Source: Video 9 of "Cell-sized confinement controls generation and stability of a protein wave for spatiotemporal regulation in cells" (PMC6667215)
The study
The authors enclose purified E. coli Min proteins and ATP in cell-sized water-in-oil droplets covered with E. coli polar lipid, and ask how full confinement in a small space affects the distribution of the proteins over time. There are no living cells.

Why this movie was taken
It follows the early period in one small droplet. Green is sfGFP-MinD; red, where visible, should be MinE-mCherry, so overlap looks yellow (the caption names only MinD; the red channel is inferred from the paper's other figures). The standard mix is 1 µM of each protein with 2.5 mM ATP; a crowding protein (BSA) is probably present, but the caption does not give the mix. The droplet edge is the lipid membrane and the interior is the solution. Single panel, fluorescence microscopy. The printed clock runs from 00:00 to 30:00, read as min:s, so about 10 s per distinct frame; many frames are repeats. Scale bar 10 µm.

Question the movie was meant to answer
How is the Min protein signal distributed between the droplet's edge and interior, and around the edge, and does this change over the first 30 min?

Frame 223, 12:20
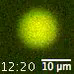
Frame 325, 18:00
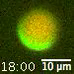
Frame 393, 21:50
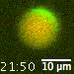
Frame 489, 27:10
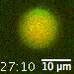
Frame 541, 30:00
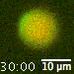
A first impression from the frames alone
Late rotation becomes uneven, like an elliptical mix of rotation and side-switching, so rotation may not be the end state. Frames: from 24:50 (right) through 25:40 (bottom) and 26:30 (left) to 27:10 (top), the MinD patch moves at a fairly even pace, roughly 90 degrees per 40 to 50 s by eye. In the last lap it covers about 150 degrees between 28:20 (right, slightly below) and 29:10 (left), then only about 35 degrees between 29:10 and 30:00. It is dense at the two sides and sparse at 27:10, 28:30 and 30:00. Established knowledge: two counter-rotating waves of unequal strength add up to an elliptical mode, which is strong and slow along its long axis and weak and fast across its short axis. Inference: slow dwell at high density with fast crossing at low density fits this, so pulsing, switching and rotation may not be a one-way sequence and the droplet may be drifting back toward switching. The main rival is a tilted or precessing rotation plane, which would also dim the patch twice per lap. An out-of-focus patch above or below could even mimic the MinD gain seen in the lumen.

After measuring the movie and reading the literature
Rotating Min wave may be tipping out of view
In the last laps seen in one droplet, the circling protein patch fades and speeds up at the top and then at the bottom; a path tipping out of the imaged slice explains this better than a return to side-to-side switching, but without depth images neither cause is proven.

No depth images exist for this droplet, so the cause of the late unevenness cannot be shown, and if the slice was exactly at the equator my preferred explanation fits no better than the reader's.

What is seen. The droplet pulses, switches sides, then from about 17 min carries one MinD patch clockwise around its edge. In the last laps the patch stays strong at left and right but falls to less than a third at the top (27:20) and dips at the bottom (28:40). It covers 140 degrees in 50 s and then only 48. The top is weak in 4 of 4 passes; the clear bottom dip occurs in 1 of 4, so the two-sided pattern rests on a single lap. The red outline shows no drift or blur.

What is inferred. The reader proposed that rotation is mixing with switching. The counter-rotating part does grow, but a circle viewed at an angle gives the same ellipse. The lumen helps. In switching, protein leaving the edge appears in the lumen at 7 of 7 troughs. At 4 of 4 top passes during rotation the lumen falls short of that relation; bleach correction roughly halves the shortfall, and a stronger correction leaves it at 1-3 sd. At the bottom, the corrected lumen is in excess in 4 of 4 passes. A patch passing on one side of the slice at the top and the other at the bottom would do this. The lumen gain is also lopsided, not the even disc of switching. With an off-equator slice, a tilted circle fits better than an ellipse, and the fitted tilt grows from 18-30 to over 70 degrees. Two of three settings also favour some real ellipticity.

Other droplets give mixed support. In Video 3, one of two rotating droplets shows uneven laps and section loss for 25 min without switching back; the other does not show clear loss. One of five, the large tethered one, holds a lasting mixed mode, so real mixed modes cannot be dismissed. Video 7 shows once-per-lap loss in 3 of 3 large droplets, too briefly to see drift. None shows the growing change.

The paper does not discuss this, but Figure 9 plots the late bands breaking up, and Figure 1D marks one droplet with a flattened loop. Later work with these proteins reports waves travelling over 10 h, against a general return to switching. What remains new is modest: one droplet whose rotation plane may be tipping, testable by fast z-stacks.

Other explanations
A. In-plane ellipse, mixing rotation with switching (the reader). FOR: growing counter-rotating part; fits as well as tilt if the slice is equatorial; a lasting mixed mode is seen in Video 3's large droplet (clockwise and counter-clockwise amplitudes 21 and 26), and the source paper draws a flattened-loop arrow for it in Figure 1D. AGAINST: a tilted circle projects to the same ellipse; the missing MinD is not in the lumen at the top; it does not explain the opposite sign at top and bottom. About 15% as the main cause.
B. Some real ellipticity on top of tilt. Axis ratio 0.93 falling to 0.69-0.77, favoured by BIC in 2 of 3 optical settings, not in the third. About 35% present (overlaps with tilt).
C. Fixed off-equator view with a wave losing strength or slowing (ATP, bleaching). Period does lengthen; not modelled separately. About 10%.
D. Fixed local membrane difference, or droplet rolling. Untested. About 10%.
E. Focus drift: red edge steady. About 5%.

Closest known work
Nearest: PMC6667215 (source, opened): same droplet plotted in Figure 9 and a flattened-loop wave drawn in Figure 1D. Left as new: only the measured late change in this one droplet and the reading that its plane tips.
PMC9177070 (opened in part): same system; standing turns to travelling depending on MinE/MinD balance; cites earlier reports of spontaneous transitions between the two. No hits for axis, tilt or elliptic.
PMC13116265 (passages read): tagged Min waves with BSA travel persistently for more than 10 h, against a general return to switching.
PMC9569390 (passages read): Min modes in vesicles, FtsZ ring selects pole-to-pole; no drift of a rotation plane.
PMC5217063 (abstract only): rotations in chambers, not spheres.
Six searches of titles and abstracts found no paper on drift of the rotation plane in spherical droplets; this is not proof of absence.

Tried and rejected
Clockwise/counter-clockwise fit as the deciding test: rejected, tilt and ellipse project alike. Equatorial-slice tilt: no better than the ellipse. Uncorrected conservation test as decisive: weakened by bleach correction. Video 3 as a clean control: only partly; switching droplets change section signal by 4-14% and 6-17%, overlapping the rotating ones at 14-25% and 6-14%. MinE as a second test: too weak. Videos 1, 2 and 8: not usable.

